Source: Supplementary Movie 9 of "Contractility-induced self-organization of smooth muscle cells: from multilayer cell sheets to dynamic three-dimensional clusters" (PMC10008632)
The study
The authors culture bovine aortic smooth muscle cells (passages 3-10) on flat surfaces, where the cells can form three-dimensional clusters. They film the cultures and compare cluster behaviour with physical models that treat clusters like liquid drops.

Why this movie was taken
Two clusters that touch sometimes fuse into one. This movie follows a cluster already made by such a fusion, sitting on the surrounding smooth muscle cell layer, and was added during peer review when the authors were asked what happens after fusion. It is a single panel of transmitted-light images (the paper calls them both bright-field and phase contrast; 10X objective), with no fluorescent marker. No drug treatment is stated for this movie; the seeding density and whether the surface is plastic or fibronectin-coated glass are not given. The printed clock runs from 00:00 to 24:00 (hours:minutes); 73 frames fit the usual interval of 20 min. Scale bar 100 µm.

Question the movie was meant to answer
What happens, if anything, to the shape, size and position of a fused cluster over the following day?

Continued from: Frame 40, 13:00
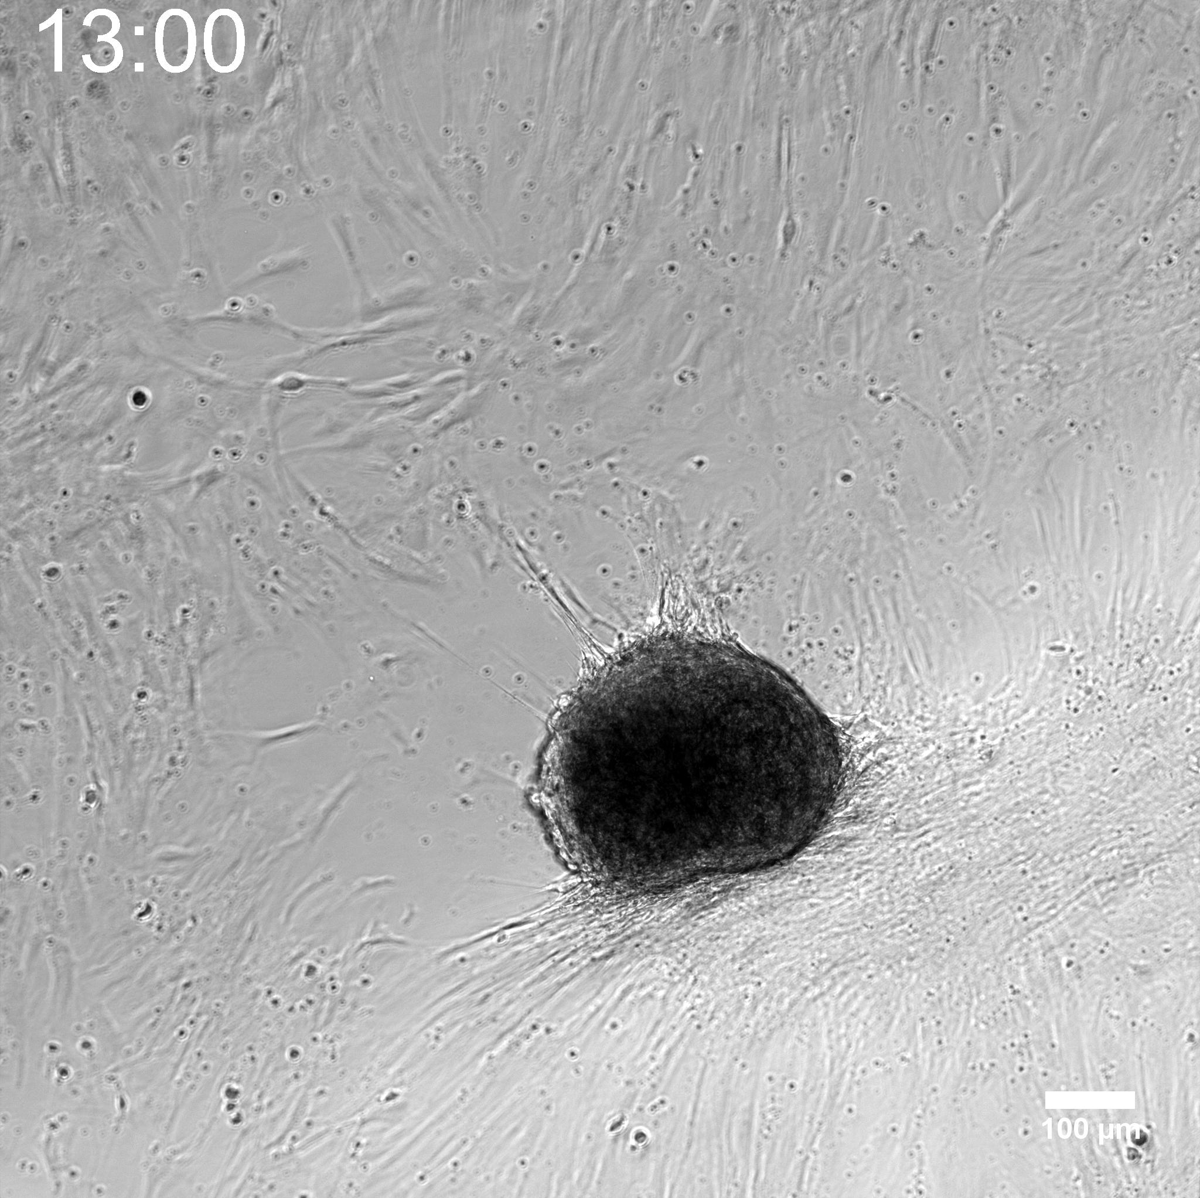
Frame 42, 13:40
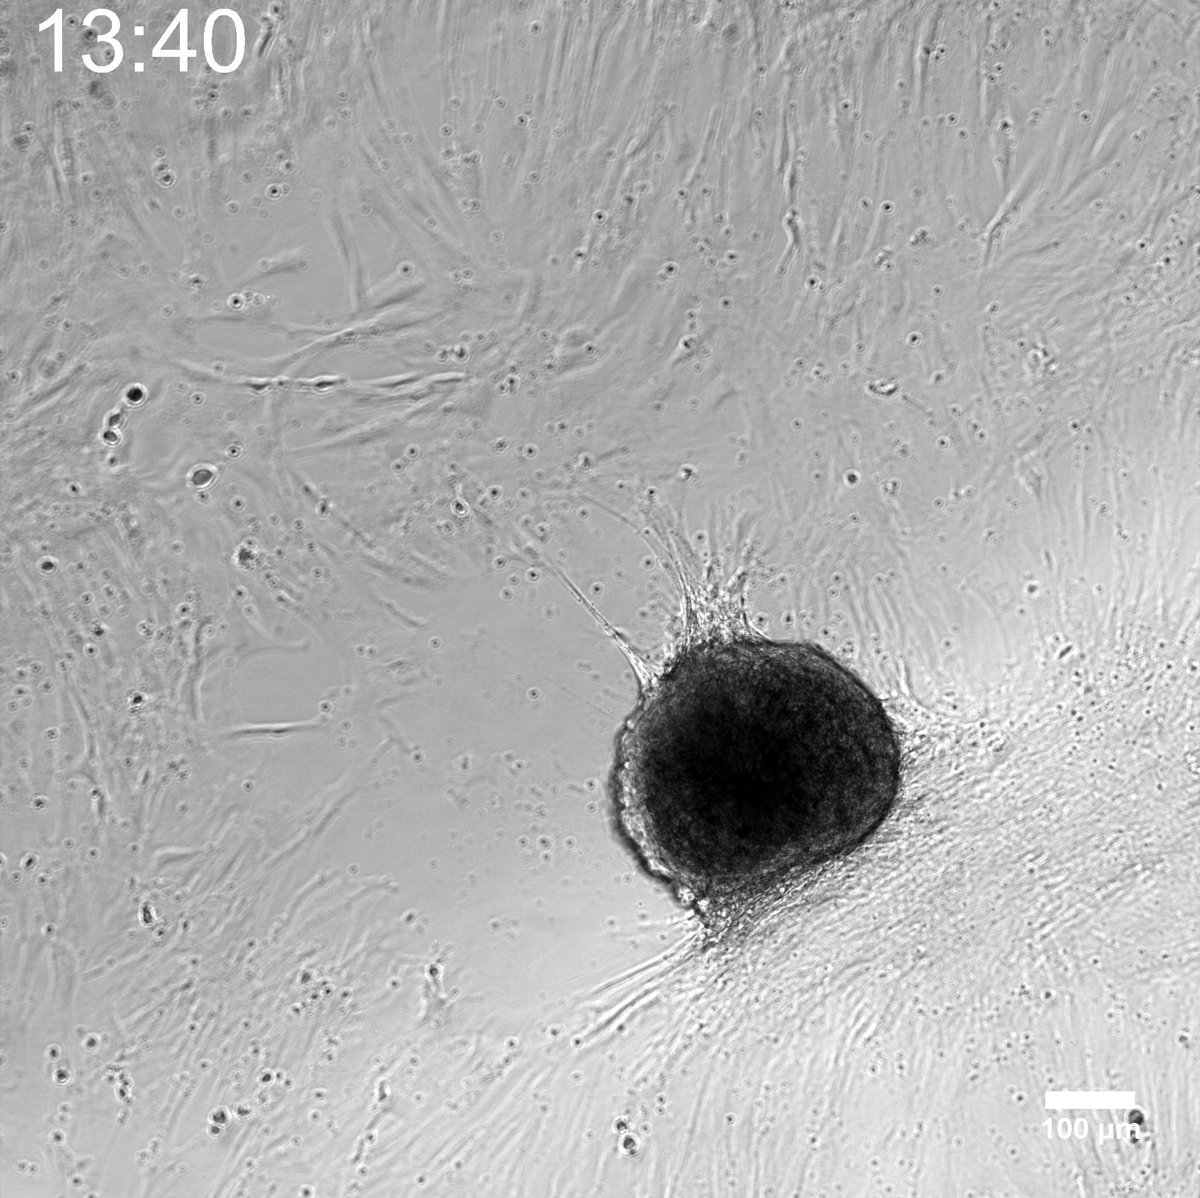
The cluster keeps sliding into the dense layer, now at its fastest pace so far: the leading end advances roughly 60 µm in 40 min and the trailing end follows by about 85 µm, about a quarter slower in the second half. Such sustained travel after release suggests continuing pull from the dense-side cells, not just elastic recoil.

The remaining anchors bear the consequences. Beside the trailing lobe, the strand bundle splits by 13:20 around a bare gap; its outer strands are then gone, probably detached, while a shorter bundle still holds. On the smooth flank, the cord lengthens and thins to a single straight strand, and the fringe stretches backward toward its old attachments. These tethers now probably act as drag, and because the trailing lobe is held to one side, the whole body turns: its notched flank swings by about 10-15°, toward the direction of the aligned cells.

Rounding progresses too. The opaque body shortens to about 300 µm at nearly constant width, and the notch flattens as cells gather in a wedge along that flank. Rounded cells on the trailing face merge into a smoother cuff, probably by joining the cortex.

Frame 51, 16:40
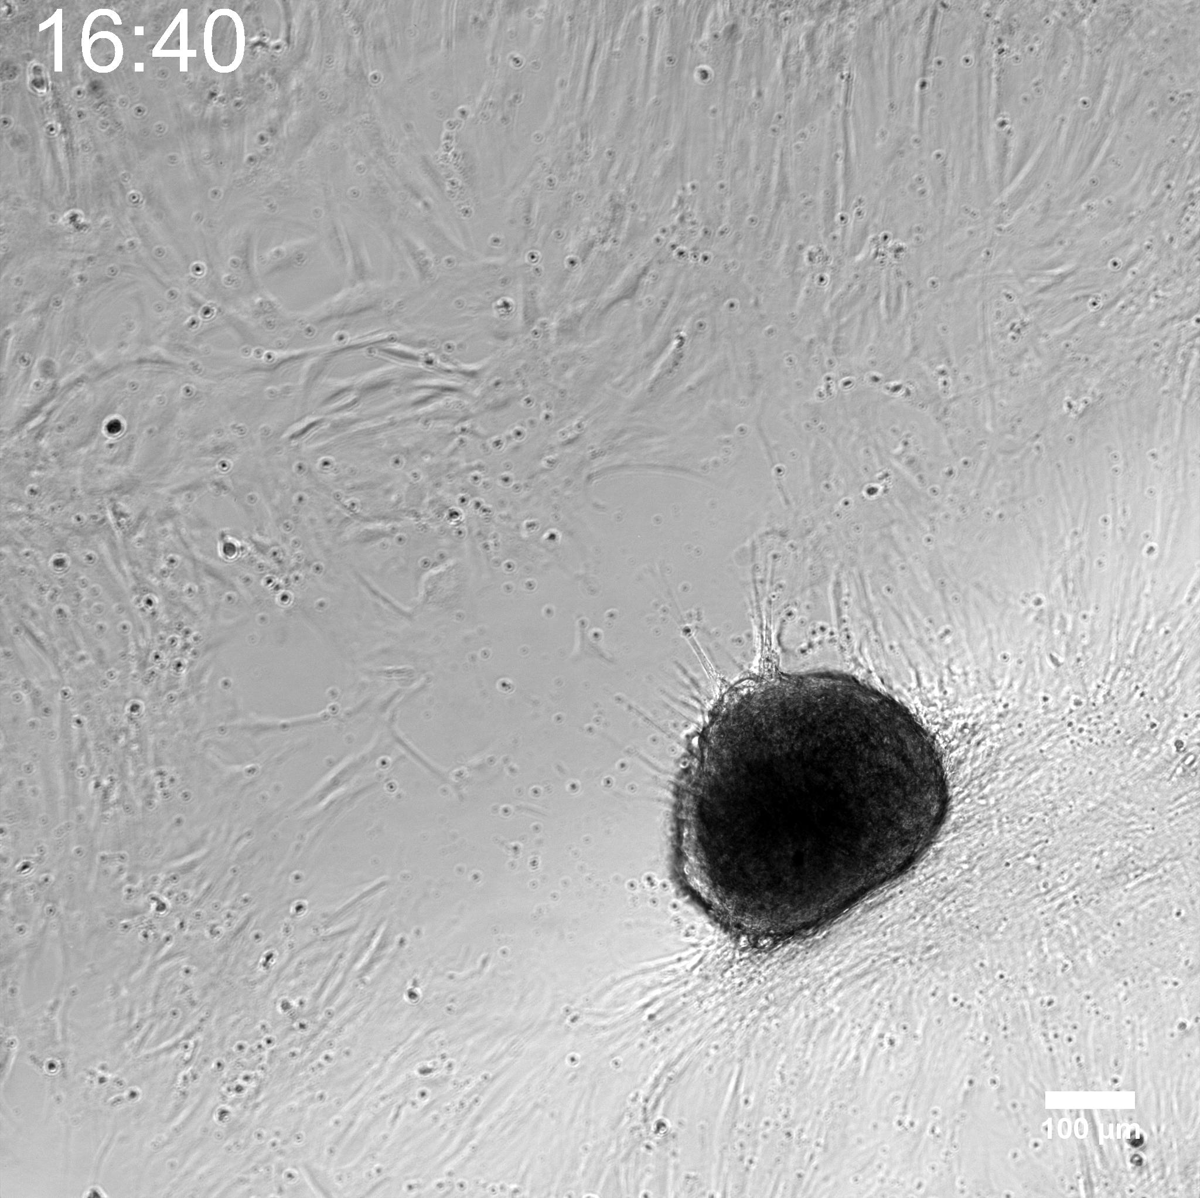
The fused cluster decelerates and settles against the dense layer, and its rounding stalls. It moves about 70 µm in three hours, half of it in the first hour, compared with about 70 µm in 40 min before. The dense-side pull is probably running down as cells there shorten or the cluster presses into them, while the remaining anchors may add drag.

Those anchors keep turning over. The single cord is gone by 14:00, probably released, and the smooth-flank fringe thins to a few straight strands. Fine radial processes then appear around the trailing shoulder, either retraction fibres or cells re-spreading onto bare substrate.

The wedge of cells along the formerly notched flank joins the body, leaving that flank almost straight with a faint dip, and the flank turns a little farther until it lies parallel to the aligned cells. With its cuff included, the cluster stays about 335 µm long but narrows from about 290 to 275 µm, its long axis running along this flank. The ratio therefore rises slightly, to about 1.2, instead of approaching one: the cuff and fringe are probably being drawn in, while adhesion or tension along the aligned cells, or an interior slow to rearrange, keeps the outline from becoming circular.

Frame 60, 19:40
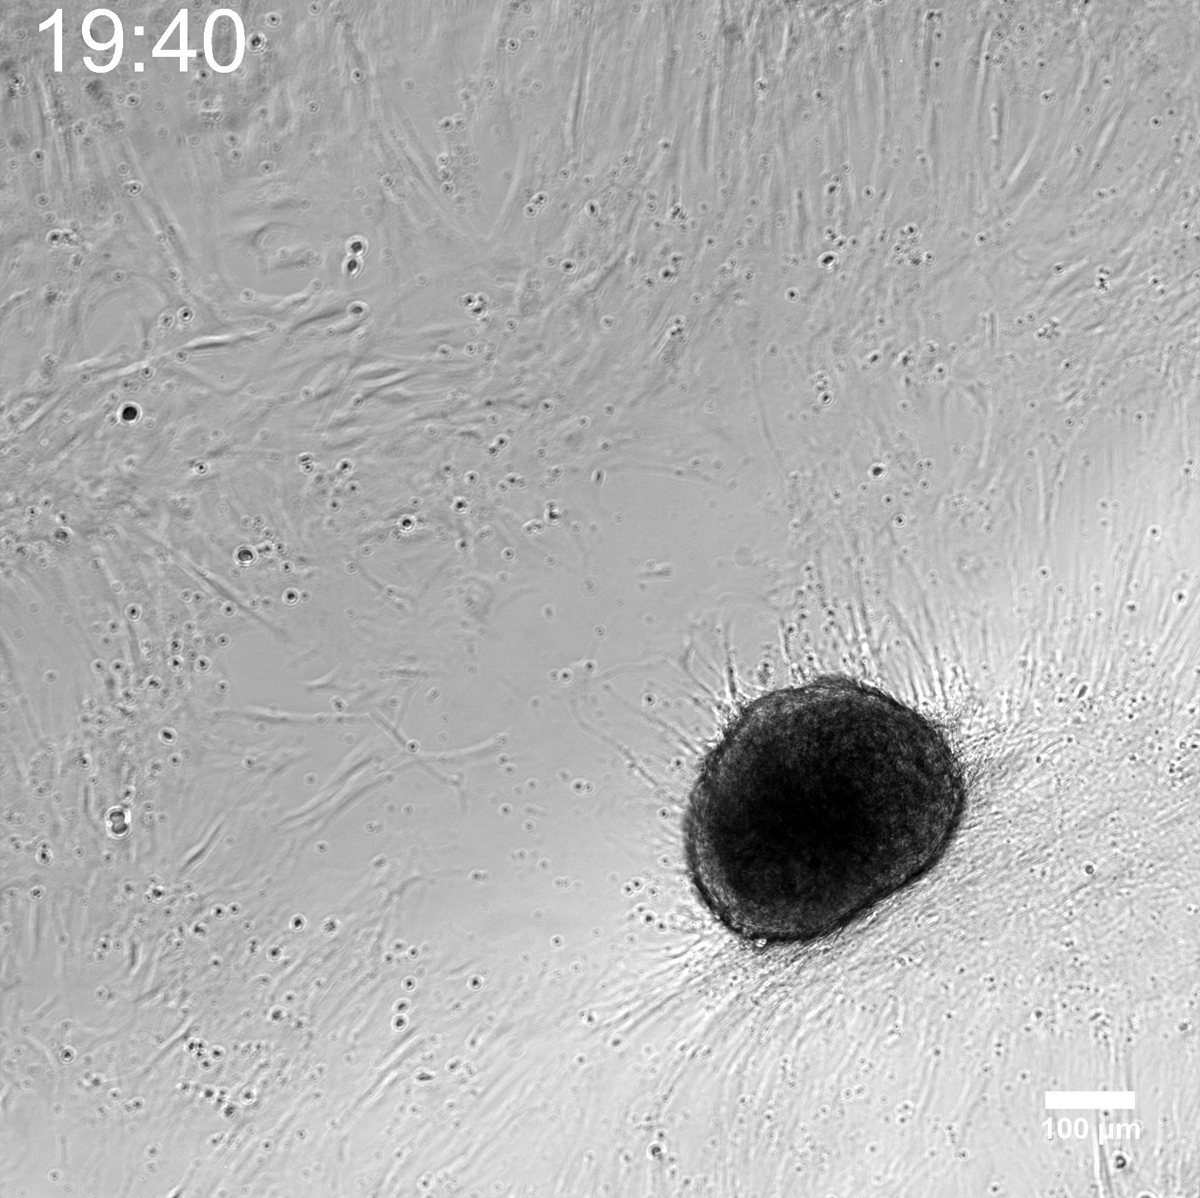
The fused cluster has almost come to rest, and most of the change is now in its surface and anchors. It creeps about 15-20 µm farther into the dense layer, mostly before about 18:00, then hardly moves. The pull there is probably close to balance with the remaining adhesions.

On the smooth flank, the conical attachment collapses into the surface by 17:20, leaving a thin thread that is lost from view shortly after 18:00. Shorter elongated cells and processes now radiate from this flank and the trailing shoulder, so many small contacts replace a few long tethers. Some cells are probably re-spreading, though retraction fibres could contribute.

The loose cuff tightens into a smooth, thin rim, consistent with its cells joining a contractile cortex. The overall outline keeps its size and its length-to-width ratio of about 1.2, so the body neither rounds nor compacts measurably. The flank against the aligned cells stays flat with a faint dip; local adhesion or slow internal rearrangement probably holds this shape.

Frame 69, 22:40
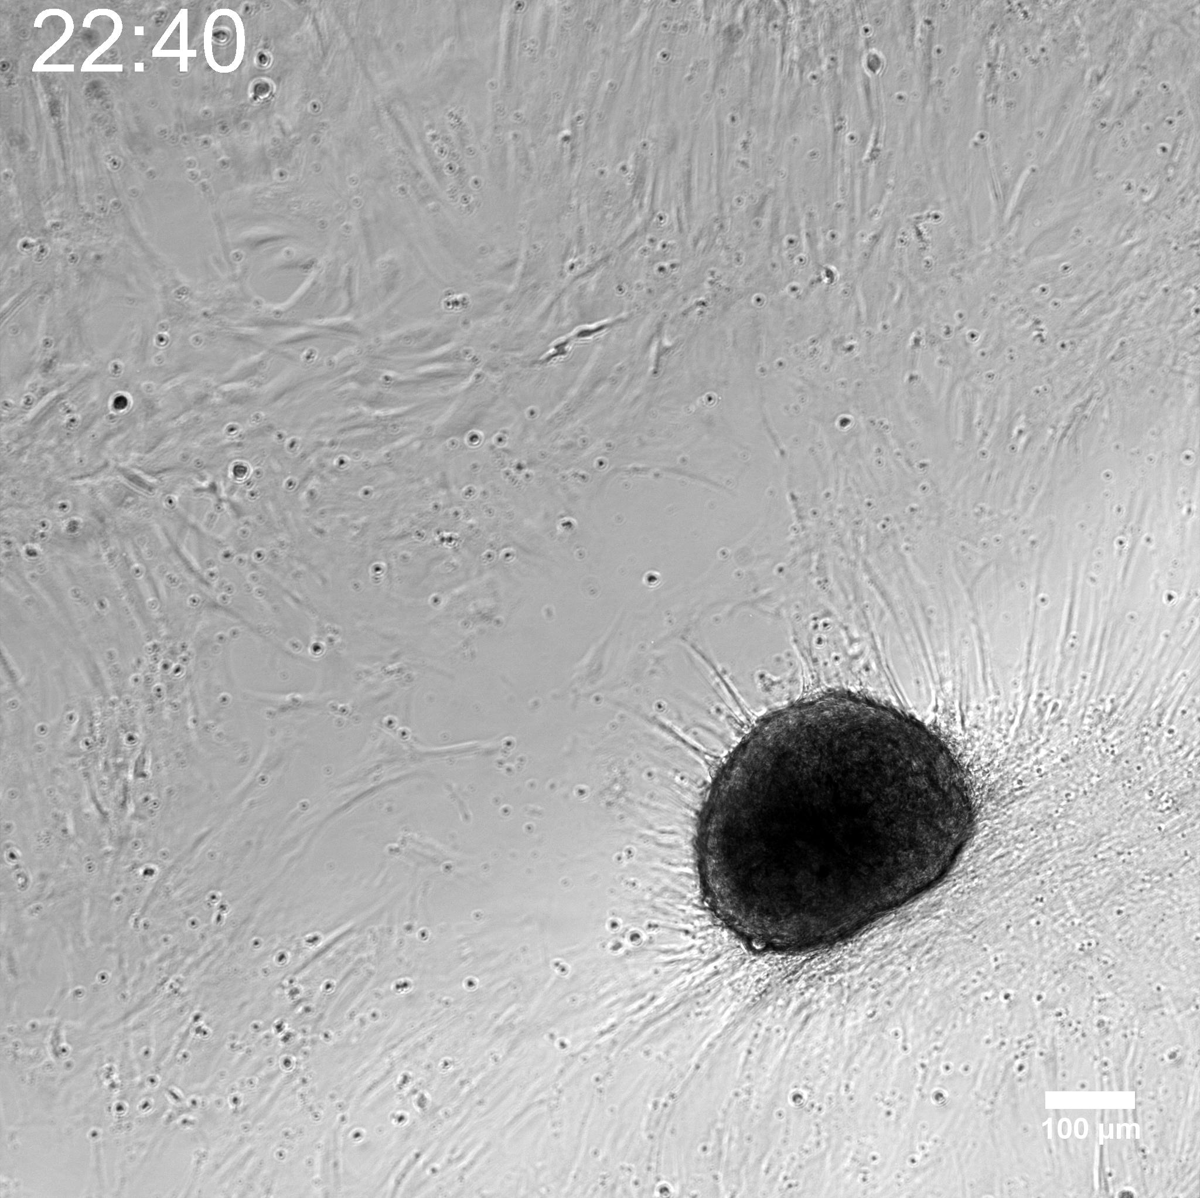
The fused cluster keeps its compact, asymmetric shape while its creep into the dense layer resumes, by roughly 15-18 µm in three hours. Its whole outline shifts without a burst, whereas landmarks in the surrounding layer move only a few micrometres, so a weak net pull, or slow crawling, persists.

Its anchors are reorganising more than its body. On the smooth flank and trailing shoulder, short processes become fewer, longer and straighter in places, with clearer gaps between them, while short spikes persist on the trailing face. Cells there have probably re-spread and come under tension, partly stretched as the cluster moves away; retraction fibres could also contribute. This renewed anchorage may slow the creep.

The cluster's length and breadth hardly change, and the flat, faintly dipped flank against the aligned cells remains. Rounding has therefore largely stalled, consistent with uneven adhesion or tension, or slow interior rearrangement, opposing cortical tension. Compaction is hardly detectable in this projected outline, whose area falls by only about 2%.

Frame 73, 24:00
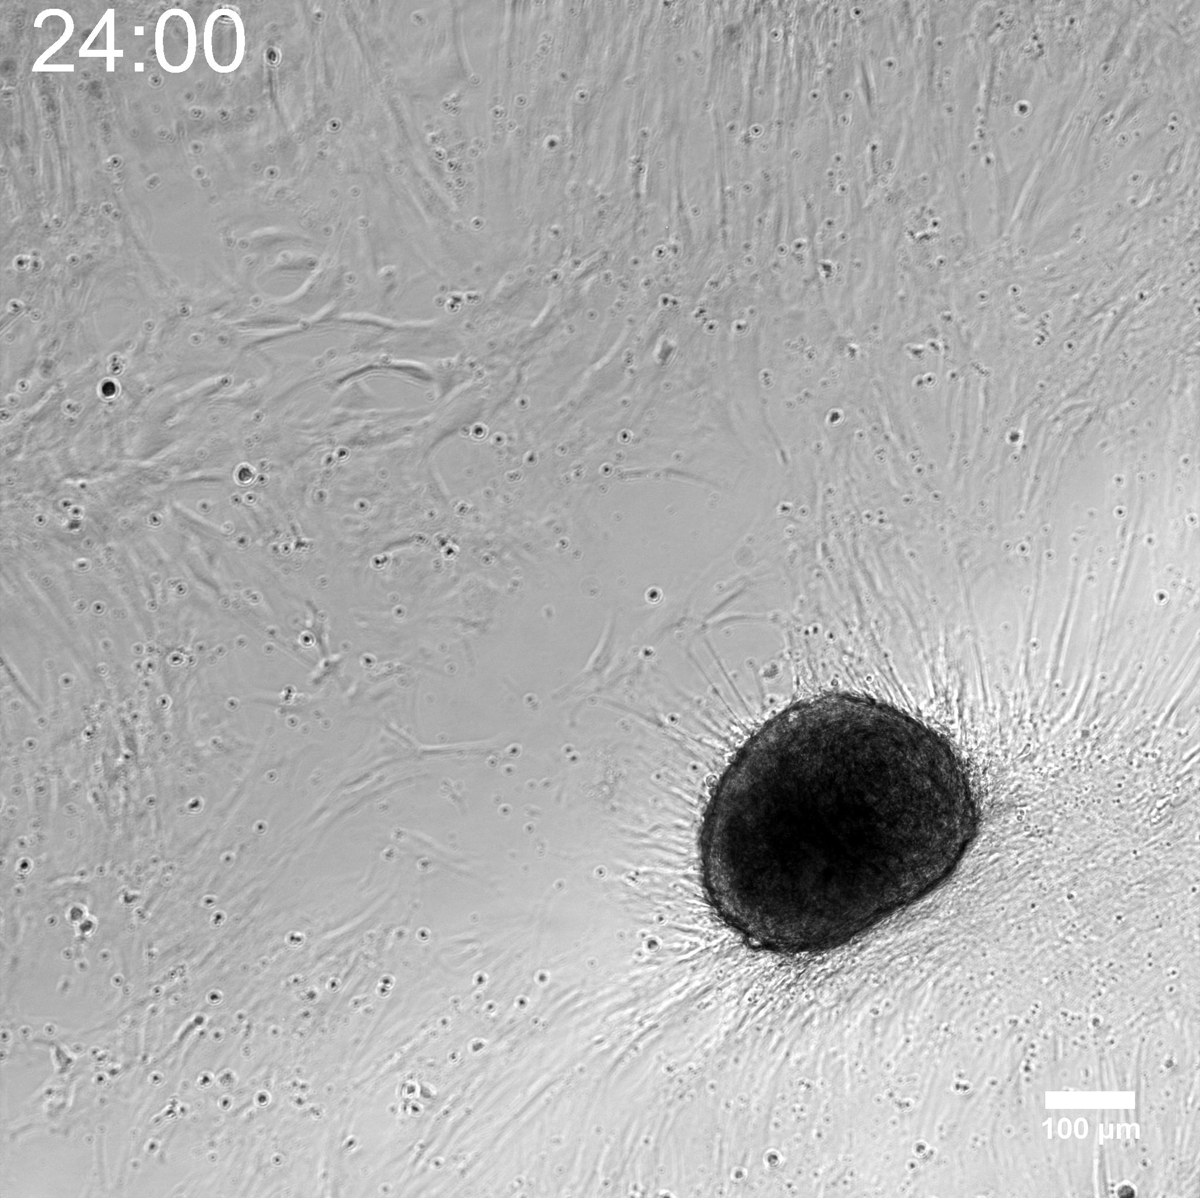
The fused cluster ends the day as one cohesive, tethered body, nearly stationary and not fully round. Any further creep into the dense layer is only about 5 µm, close to the measurement limit, so pull and anchorage are now almost balanced.

Its anchors keep turning over. The stout processes on the smooth flank thin, while finer, more closely spaced ones surround that flank and the trailing shoulder. One thin strand now meets a curved cell in the surrounding layer. Cells there are probably re-spreading and sharing load across many small contacts, although a slight focus change could exaggerate the fine detail.

Including its rim, the cluster is still roughly 330 by 265 µm, and the flat flank persists, parallel to the aligned cells. Overall, rounding was very slow for eleven hours, sped up while the sparse-side fan thinned and let go, and stalled after about 14:00; fast travel followed the main release. Cohesion and cortical tension probably favour a drop-like shape, but adhesion and slow rearrangement limit it.

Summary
Aortic smooth muscle cells in a fused cluster pull on one another and, through fans and strands of cells, on the surrounding layer; shape and position reflect the balance of cohesion, contraction and anchorage. Until about 11:00 the cluster rounded only slowly, keeping two lobes and a fading seam, while its tethers were remodelled and it crept toward the denser layer. Rounding then sped up as the sparse-side fan thinned, and between 12:20 and 12:40 most of the fan let go. The cluster slid toward the dense layer, fastest between about 12:40 and 13:40, as the remaining strands stretched or released, and it turned by about 30° until its formerly notched flank lay along the aligned cells. After about 14:00 it slowed and stopped rounding, and the cells left on its trailing face later tightened into a thin rim. From 17:00 onward it only crept, while many fine processes appeared around it. The fan probably restrained the cluster: its release set the timing of fast travel, and its weakening probably helped rounding, although contraction of the cluster could instead have torn the fan.

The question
Partly answered. Shape and position are clear: the cluster stays fused, goes from about 405 × 250 µm to 330 × 265 µm (length-to-width ratio about 1.6 to 1.2), and its centre moves roughly 300 µm. Nearly half of the fall in ratio comes slowly before 11:00 and the rest within about three hours. Frames at 00:00 and 09:00 show the slow phase, 13:00 the release, and 19:40 and 24:00 the settled, flat-sided body. Size is unresolved. The projected area falls perhaps 15–20%, mostly while the body rounds and little afterward, but a height gain of about a fifth would keep volume constant, and height is unseen. The companion movies help: Movie 7 ends with this same cluster, its ratio already nearly stalled at about 1.7 for 14 h. In Movie 5 an elongated cluster rounds steadily from about 2.9 to 1.1 in a day, mostly while ringed by anchoring cells, and when one flank lets go it travels without rounding faster. So tether release is not generally required for rounding; whether it was here is open, and no force was measured.

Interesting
1. The cluster kept travelling for hours after its fan released, toward the denser layer. Dense-side cells may pull it persistently; crawling is the alternative. Moderately confident. Laser-cut either fan during traction force microscopy, with and without blebbistatin.

2. Rounding stalled at a ratio of about 1.2 while one flank stayed flat and parallel to aligned cells (16:40 to 24:00). Local adhesion or tension may pin that side, or the interior may be too solid-like to rearrange. In other work, mesenchymal spheroids fused more slowly than epithelial ones despite higher apparent surface tension, so the liquid-drop picture can fail [PMC7387529]. Fairly confident of the stall, unsure of the cause. Detach the finished cluster and see whether it rounds; image actin, cadherin and nuclei in three dimensions.

3. Cells from the failed fan gathered on the trailing face (13:00) and then seemed to join a smooth rim, while fine processes later spread around that side. Clusters may recycle lost anchors into cortex and new tethers. In HeLa cells, partial loss of adhesion triggers actomyosin-driven rounding that leaves retraction fibres behind [PMC10165398], which could explain the rounded fan cells and the threads. Tentative, because individual cells cannot be followed. Photoconvert fan cells before release and track them; label focal adhesions to separate new adhesion from retraction fibres.

